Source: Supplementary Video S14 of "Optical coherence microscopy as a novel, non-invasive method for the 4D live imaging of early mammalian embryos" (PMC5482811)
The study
The authors build an optical coherence microscope (OCM) that forms 3D images from back-scattered infrared light, and test it on living mouse and pig oocytes and embryos.

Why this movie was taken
It is the long time-lapse test, on an unlabelled, untreated mouse zygote (F1 C57BL/6 x CBA mother) in M2 medium at 37.5 °C. Panel a: bright field. b-d: OCM in XY, XZ and YZ planes. f-h: the same planes, probably as minimum intensity projections of 15 µm slices; the "1x" insets are not explained in the available text. e: 3D view of automatic segmentation; in a related video the female pronucleus is blue, the male red and nucleoli yellow, but the colours are not confirmed here. In OCM, cytoplasm is bright and speckled, nuclei are dark to grey, nucleoli are blackish and spindle microtubules are dark grey; chromosomes do not show in the projections. One 3D dataset every 120 s for about 13 h (390 numbered frames). Volumes are averaged over time, so fast events may blur. Scale bar 30 µm.

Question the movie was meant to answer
What can OCM show of intracellular structures, and how they change over time, around the first embryonic division?

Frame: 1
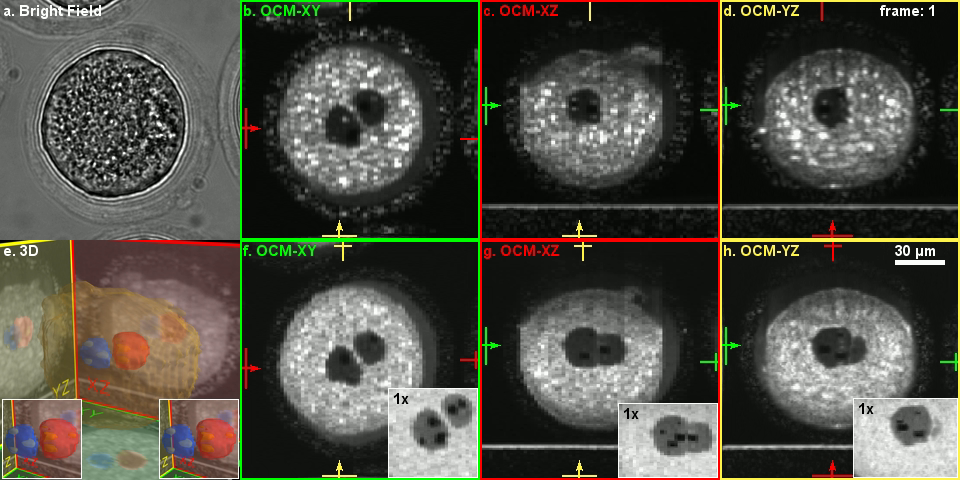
This is a one-cell mouse embryo, in which the egg's and sperm's genomes still sit in separate pronuclei within one cytoplasm, all inside the zona pellucida. Normally each pronucleus replicates its DNA while microtubules and actin help bring the two to the cell centre. In mouse, the pronuclei do not fuse: at mitotic entry both envelopes break down, and the chromosomes are gathered by microtubules that, from other work, first form two adjacent arrays and then a bipolar spindle, before cytokinesis makes two blastomeres. OCM follows this without labels, because organelle-rich cytoplasm scatters light strongly while nucleoplasm, nucleoli and spindle scatter less. The movie asks how much of this sequence that contrast alone can reveal.

The zygote is now in interphase, with both envelopes evidently intact: two sharply bounded, weakly scattering pronuclei lie side by side near the centre, and organelles are excluded from them. Each holds several still darker nucleoli (nucleolus precursor bodies), most clearly in the insets. Migration is therefore largely complete, which suggests late S or G2, though DNA content is not visible. One pronucleus is larger, probably the paternal one, as is usual in mouse. The cell is rounded, with no spindle or furrow.

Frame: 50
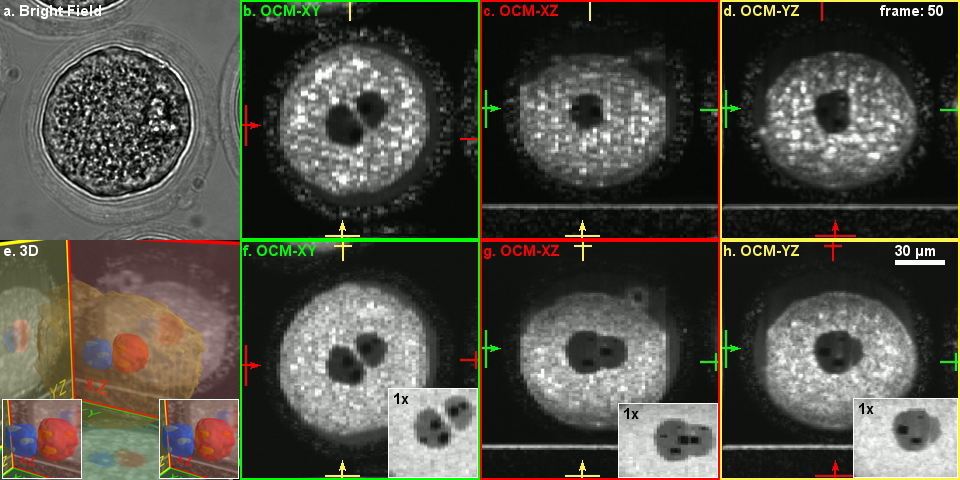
The zygote stays in interphase for these roughly 98 minutes. Both pronuclei keep sharp, organelle-free boundaries, so their envelopes are evidently still intact and no nuclear content has mixed with the cytoplasm. They remain side by side near the centre with almost no change in spacing or size, which supports the earlier reading that migration was nearly finished. The cytoskeleton is probably now holding them there while the zygote completes S phase or waits in G2, a long phase in the first mouse cycle, until enough cyclin B-CDK1 is active for mitotic entry.

The nucleolus precursor bodies persist and shift only slightly within each pronucleus, as expected of dense bodies in an interphase nucleus, whereas they would disassemble around envelope breakdown. The cytoplasm keeps its strong, speckled scattering, with no weakly scattering spindle region. The cell outline in bright field is slightly irregular from the start and stays so, becoming only marginally more oval, so the cortex gives no clear sign of changing tension and there is no furrow.

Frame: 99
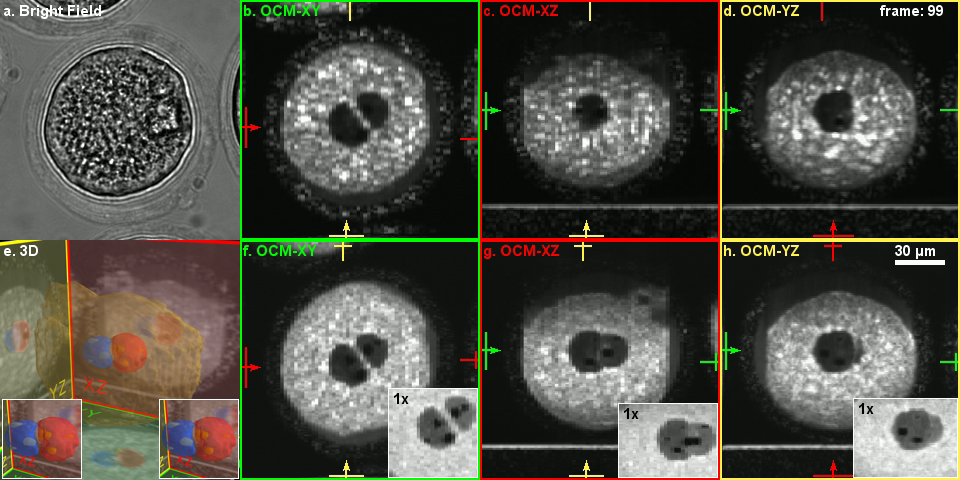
The zygote is still in interphase after another 98 minutes or so, more than three hours into the recording. Both pronuclei keep sharp borders and almost the same size, and the nucleolus precursor bodies persist, moving only slightly, so mitotic entry has not visibly begun.

The one modest change is where the pronuclei face each other. The thin layer of strongly scattering cytoplasm between them becomes easier to follow, clearest at the end, and the facing sides look flattened. The two envelopes therefore still bound separate compartments, as expected if the pronuclei do not fuse. The cytoskeleton probably presses them together around trapped organelles, although a slight rotation of the pair could also expose the gap.

A small body with a weakly scattering centre, against the cell's surface in XZ, lies directly over the refractile, granular body that bright field now shows more clearly, so both are probably the second polar body with its nucleus. The cell becomes slightly more oval, and its irregular outline persists, in bright field as well as OCM, so this shape belongs to the cell and is not just reconstruction. It fits a compliant interphase cortex under low tension, but tension is not measured.

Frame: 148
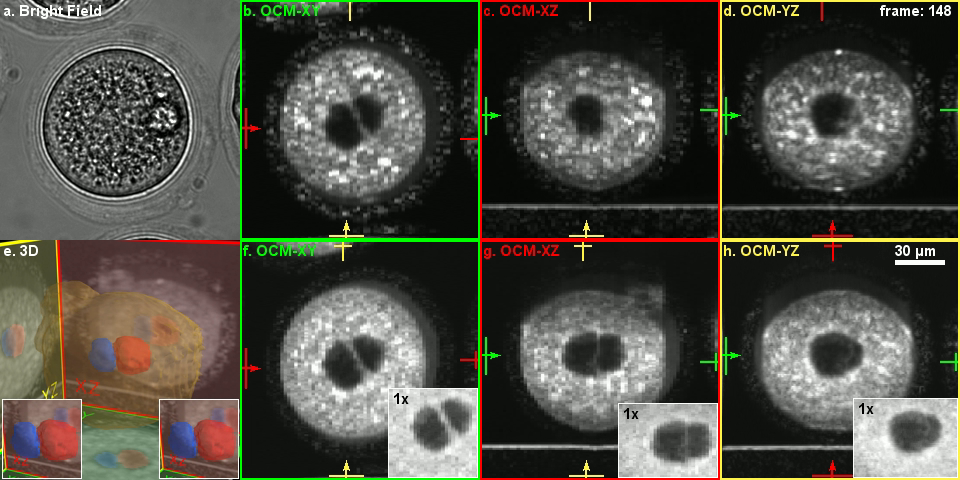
The zygote is now entering mitosis, and its nucleoli are the first clear sign. The nucleolus precursor bodies are present in both pronuclei for most of this interval, then disappear from both within about the last 16 minutes, leaving evenly grey interiors in the insets and no nucleoli in the segmentation. Because each OCM volume appears to pool about 20 minutes, the true loss could be quicker. Loss from both pronuclei at about the same time suggests a shared cytoplasmic signal, probably rising cyclin B-CDK1, which in other cells phosphorylates nucleolar proteins and disperses them as chromosomes condense. Condensation itself is not visible here.

The pronuclei also swell slightly first, their cross-sections growing by about 10% over roughly half an hour while the nucleoli are fading. The envelopes have not clearly broken down: both pronuclei still exclude organelles and a thin layer of cytoplasm still separates them, but their borders look softer at the end, so breakdown may be close or starting.

The cell rounds up mainly in the last half hour. Its oval shape relaxes, and in the last few minutes its irregular surface begins to smooth in bright field, probably as cortical actomyosin tension rises toward mitosis. No spindle is visible yet.

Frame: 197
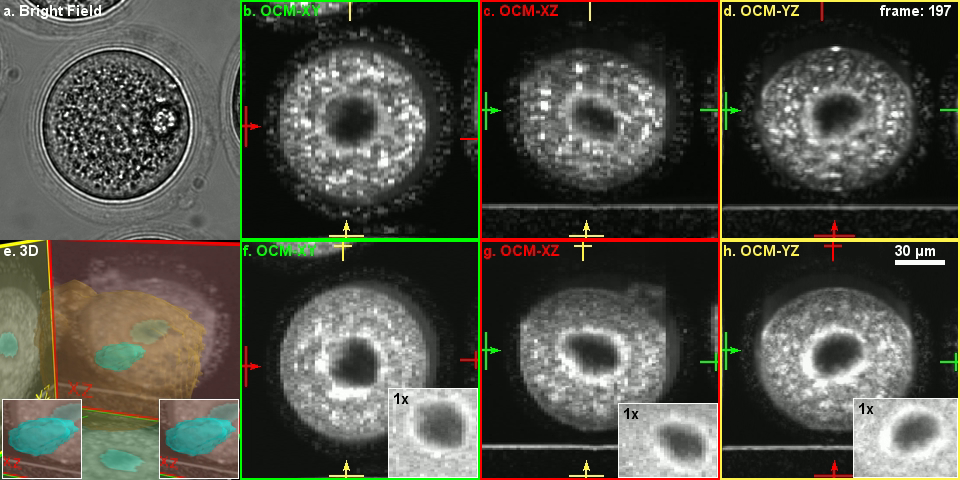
The zygote has broken down both pronuclear envelopes and built what is most likely the first mitotic spindle. Within about 16 minutes the two separate pronuclei become one lobed, greyer region, now segmented as a single object, with a faint trace of the partition between them. The organelle-free space also collapses, losing about a third of its XZ section in some 24 minutes, as expected when the envelopes stop holding cytoplasm out. The partition fades over roughly the next half hour, so the parental compartments join only at mitosis, as expected in mouse. The two lobes could reflect paired microtubule arrays or just leftover cytoplasm and membrane; OCM cannot tell.

The region then compacts into a smooth, tilted oval about 30 µm long, which keeps its shape but goes on shrinking slowly for the last 45 minutes or so. Microtubules probably exclude organelles from it, while a strongly scattering rim builds up around it, probably the mitochondria and ER that other work finds gathered around the first mouse spindle [PMC12339001]. The steady shape suggests prometaphase or metaphase. The cell surface becomes smooth and stays round, as expected of mitotic cortical tension, with no anaphase elongation or furrow.

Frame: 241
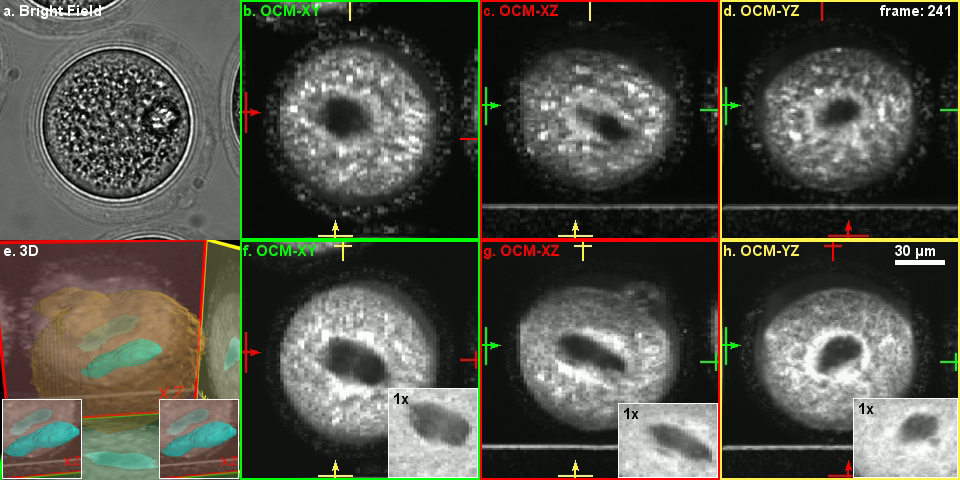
The spindle lengthens throughout these roughly 88 minutes, and by the end the zygote is probably entering anaphase. In XZ it stretches steadily along its tilted axis from about 30 to 39 µm over the first 75 minutes, then roughly twice as fast, to about 44 µm, in the last 14. It becomes slender in XZ but keeps a width of more than 20 µm in XY, and its YZ section shrinks a little. The slow phase, which gives most of the lengthening, probably reflects microtubule arrays aligning and focusing into one bipolar spindle. The late acceleration suggests that APC/C has triggered cohesin cleavage and that sliding antiparallel microtubules are driving the poles apart, but without visible chromosomes late metaphase remains possible. Envelope breakdown was about three hours earlier. The first mouse mitosis is known to be long, but usually 90 to 120 minutes [PMC5575289], so this embryo seems slow; delayed APC/C activation, the spindle checkpoint or the recording conditions could each contribute.

Strongly scattering organelles still line the spindle, most clearly along its flanks, as though the microtubules both exclude and gather them. At the end the cytoplasmic speckle looks smoother and streakier, perhaps because faster organelle movement blurs in the time averaging. The cell is still round in bright field, with no cleavage furrow yet.

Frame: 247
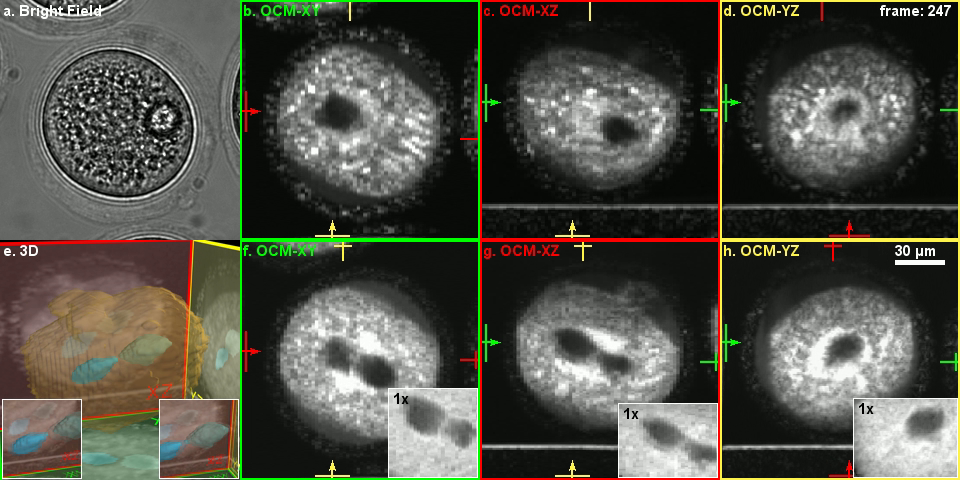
The zygote is now clearly in anaphase, which supports the earlier call. Within about 12 minutes the single elongated spindle pinches at its middle into two lobes. A waist appears after roughly 4 minutes and deepens steadily, and by the end the segmentation reports two bodies, although a thin, greyer bridge still joins them in the projections. The sister chromosome sets are probably being driven apart with the lobes as the overlapping microtubules of the midzone slide. The bridge is probably that midzone, bundled more tightly. Strongly scattering organelles crowd against the waist, perhaps moving into space the narrowing spindle has vacated.

The cell begins to elongate along the same axis. In OCM its flanks flatten and draw away from the zona beside the waist, whereas bright field keeps the cell round until about the last 4 minutes and then shows only slight elongation. Pooling of volumes over about 20 minutes may make OCM show the change early. The flattening suggests that signals from the midzone, probably RhoA activated through centralspindlin and Ect2, are beginning to contract the equatorial cortex while the polar cortex relaxes. No indented cleavage furrow is visible yet, so cytokinesis is at most starting.

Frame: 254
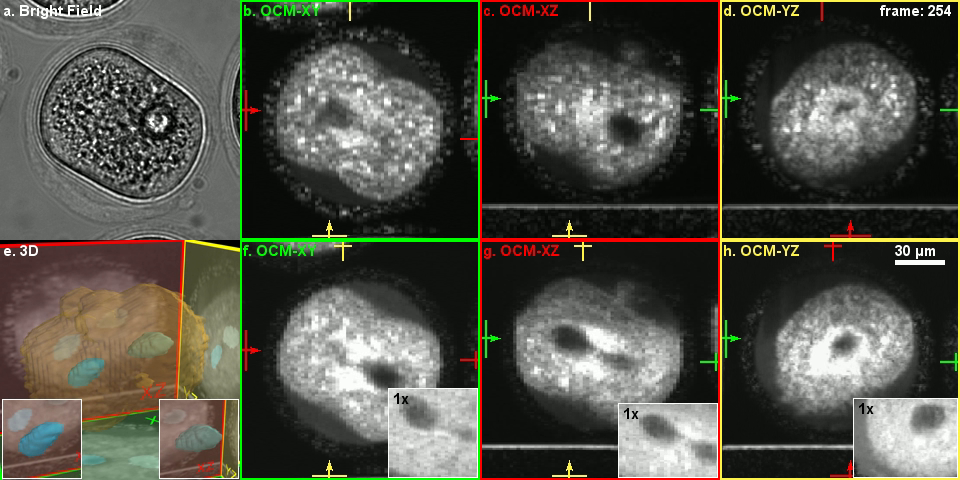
Cytokinesis has now started: within about 14 minutes the zygote goes from flattened flanks to a shallow cleavage furrow. The cell first elongates along the spindle axis. About 8 to 10 minutes in, opposite flanks begin to indent in OCM XY, and the notches deepen to the end, widening the space beneath the zona. Bright field shows mainly straight flanks, so ingression is still slight. The furrow crosses the spindle axis near its middle, as expected if midzone signals position a contractile actomyosin ring, which would divide the egg into two similar blastomeres.

Inside, the two spindle lobes move slightly farther apart and shrink, consistent with late anaphase. Their microtubules are probably shortening and depolymerising, letting organelles refill the space, although lobes tilting out of a slice could exaggerate the loss. The bridge thins and fades, remaining as a faint strand in XZ, probably the compacting midzone. Strongly scattering organelles now fill much of the region between the lobes. New nuclei are not yet recognisable.

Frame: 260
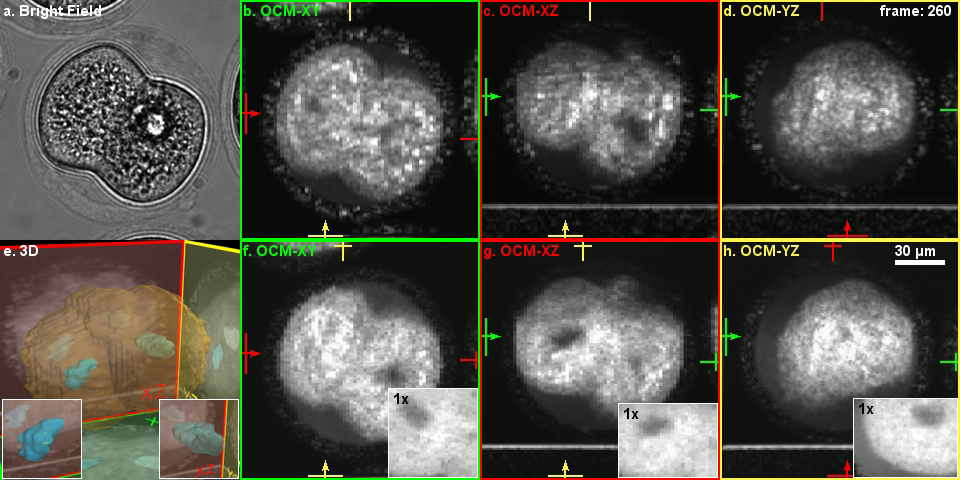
The zygote is now well into cytokinesis: within about 12 minutes the shallow furrow becomes a deep constriction between two similar-sized halves. In bright field the straight flanks begin to curve inward after about 4 minutes, then ingress steadily on both sides, as OCM confirms. The actomyosin ring is probably shortening and pulling the membrane in, while each half rounds up. A broad neck still joins them, so two separate blastomeres do not yet exist.

The spindle continues to disassemble. Its two lobes become smaller, fainter and ragged, and the grey strand between them is no longer distinguishable in XZ, although the compacted midzone could simply be too thin to resolve. This suggests telophase, with falling CDK1 activity letting microtubules depolymerise and organelles reoccupy the space. The strongly scattering organelles that crowded the spindle also spread out, evening the cytoplasm, and the speckle looks streaky, perhaps because furrowing drives cytoplasmic flow that blurs in averaging. New nuclei are still not recognisable; envelopes may be reforming around chromosomes too compact to see.

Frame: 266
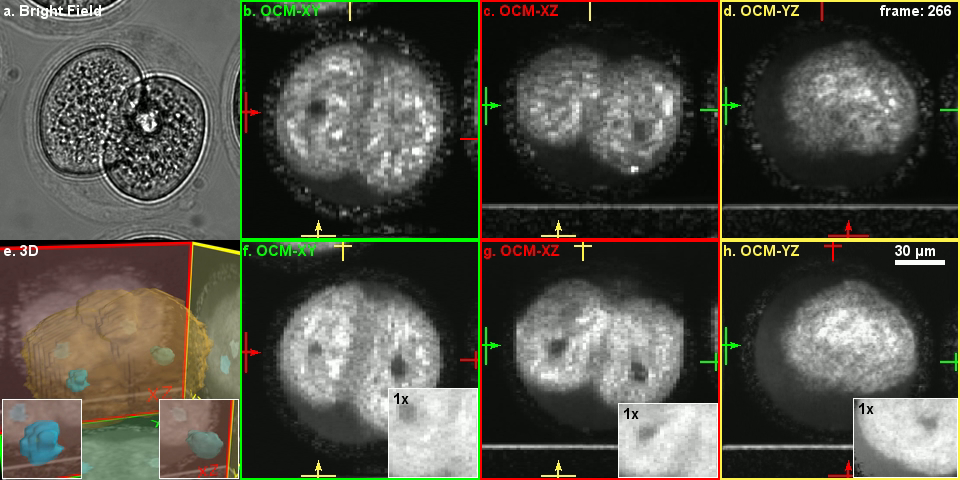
The furrow completes its visible ingression within these 12 minutes, and the zygote becomes two similar-sized blastomeres inside one zona. In bright field a boundary crosses the former neck after about 4 minutes. The halves then round up and settle against each other, overlapping because they lie at slightly different depths in XZ. By the end a band of weaker scattering separates them in OCM XY, probably the new membranes and organelle-poor cortex. The actomyosin ring has probably closed onto the midzone remnant. Abscission cannot be judged, and in other work on mouse embryos sister cells stay joined by a microtubule bridge well into interphase.

In each blastomere the ragged, weakly scattering remnant of the spindle shortens into a compact, rounder spot several micrometres wide. This may be the first sign of nuclear reformation, with envelopes closing around decondensing chromosomes, but residual spindle microtubules could look the same. No nucleoli or sharp nuclear borders are visible yet.

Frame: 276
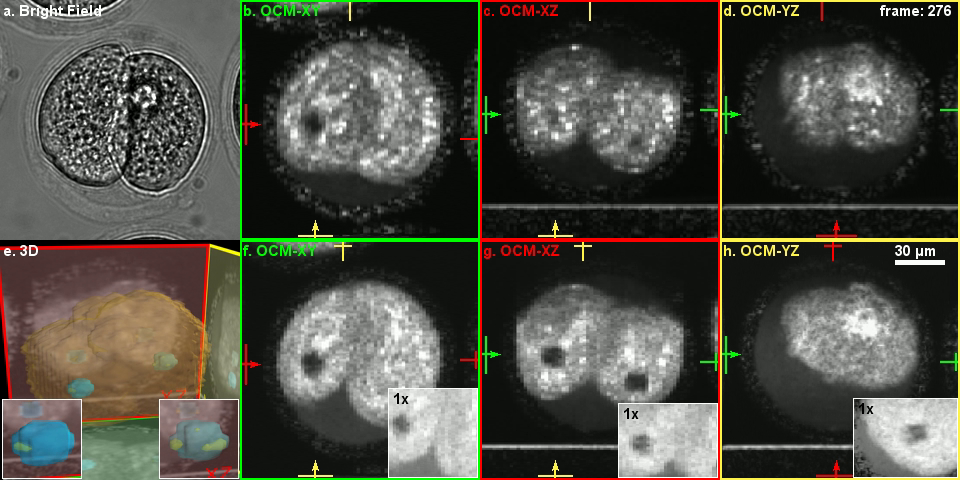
The two blastomeres are now rebuilding interphase nuclei, which supports the earlier tentative reading. Over these 20 minutes the ragged, weakly scattering spot in each cell becomes rounder and sharper-edged and widens from about 8-10 to 11-12 µm, clearest in XZ. A shrinking spindle remnant would do the opposite, so a closed envelope is probably importing protein and swelling as the chromosomes decondense. The second nucleus fades from OCM XY only because it lies outside that slice; it persists in XZ. Small, darker inclusions appear in the insets, perhaps new nucleolus precursor bodies assembling. Segmentation marks a few in each nucleus, but in one of them the marks come and go between volumes, so these bodies are still near the detection limit.

The sisters also shift within the zona and flatten together, their overlap giving way to a straighter boundary, probably as post-mitotic cortical tension relaxes and adhesion spreads the contact. The cytoplasmic speckle becomes more discrete, consistent with organelle movement slowing after cytokinesis and supporting the earlier motion-blur explanation.

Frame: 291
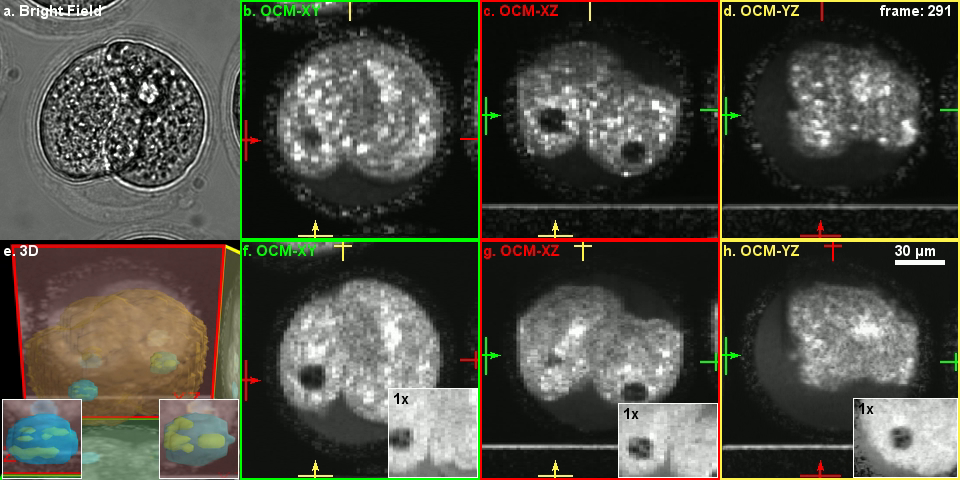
The two daughter nuclei keep maturing into interphase nuclei over these 30 minutes. Both grow gradually, one reaching about 15 µm and the other about 13 µm, and their borders sharpen against the organelle-rich cytoplasm, as expected if sealed envelopes are importing protein while chromatin decondenses. Dark inclusions become distinct from the greyer nucleoplasm in the insets, supporting the reassembly of nucleolus precursor bodies. Segmentation marks several persistently in one nucleus, but in the other they appear only intermittently until about the last 8 minutes. The sisters may be slightly out of step, although small bodies near the detection threshold could give the same delay. DNA replication probably begins around now, since G1 is known to be short in mouse two-cell embryos, but OCM cannot show it.

The blastomeres also spread against each other: their notches become shallower in bright field and the pair fills a rounder outline, probably as cortical tension falls and E-cadherin adhesion holds the contact. Their boundary becomes oblique and overlapping again, and each nucleus travels 6 to 8 µm while staying off-centre, so the pair is probably rolling or tilting within the zona. In one blastomere strongly scattering organelles gather into a dense patch between nucleus and contact, so the organelles that spread out at cytokinesis do not stay evenly mixed.

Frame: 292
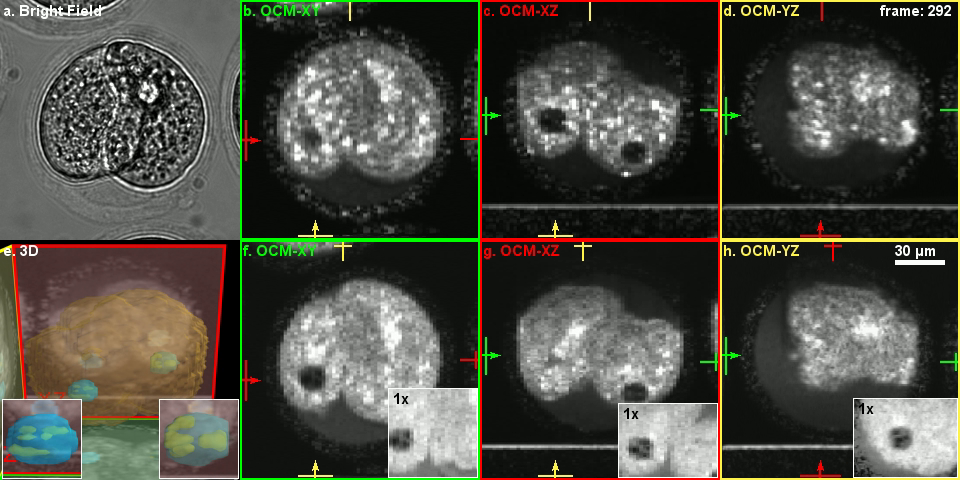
The two blastomeres remain in interphase, with no visible biological change over these two minutes. Both daughter nuclei keep their size, sharp borders and off-centre positions, and their envelopes still exclude the strongly scattering organelles in XZ. The dark inclusions, probably nucleolus precursor bodies, also persist in the insets and in the segmentation of both nuclei. The contact between the sisters and the notch beside it hold their shape. The 3D rendering is only seen from a different angle, so the altered outlines of the segmented nucleoli there are not evidence of movement or fusion.

This stability fits the slow pace of nuclear growth and blastomere spreading seen over the previous half hour: import, chromatin decondensation and adhesion probably continue, but add too little in two minutes to resolve. Temporal averaging would also hide small differences between neighbouring volumes.

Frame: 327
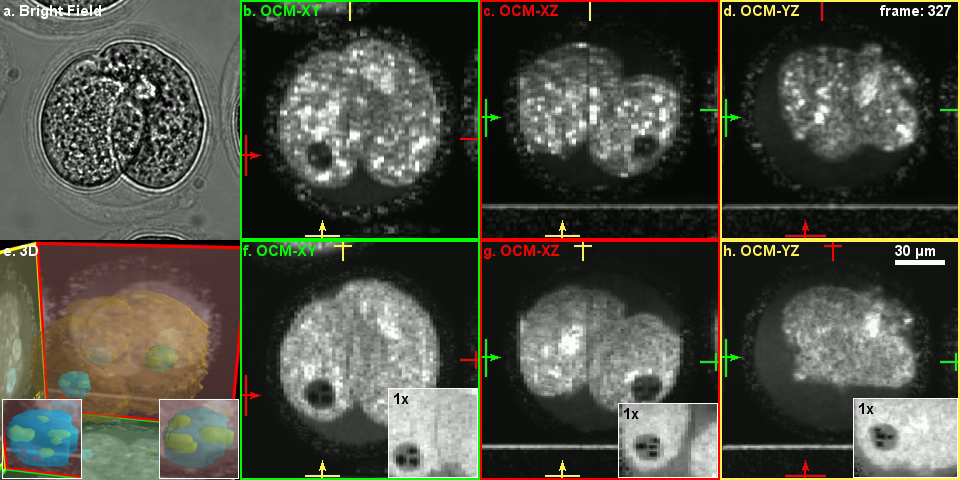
The two daughter nuclei keep maturing in interphase over these 70 minutes. Both enlarge modestly and gradually and stay sharply bounded, as expected if intact envelopes keep importing protein while chromatin decondenses. Inside, the dark inclusions become easier to resolve as several separate bodies in greyer nucleoplasm. This strengthens the case for reassembled nucleolus precursor bodies, which probably grow as they recruit protein or move apart as the nucleus swells. From timing alone, the cells are probably in S phase.

The sisters also rearrange slowly. One nucleus moves several micrometres, leaving the XZ slice but staying clear in XY, so it has not disassembled. Meanwhile, that blastomere extends at its lower end, and the pair looks more evenly side by side in bright field. The sisters probably rotate against each other while adhesion holds the contact, carrying the nucleus along, although the cytoskeleton could also move it within its cell. No spindle or new furrow is visible.

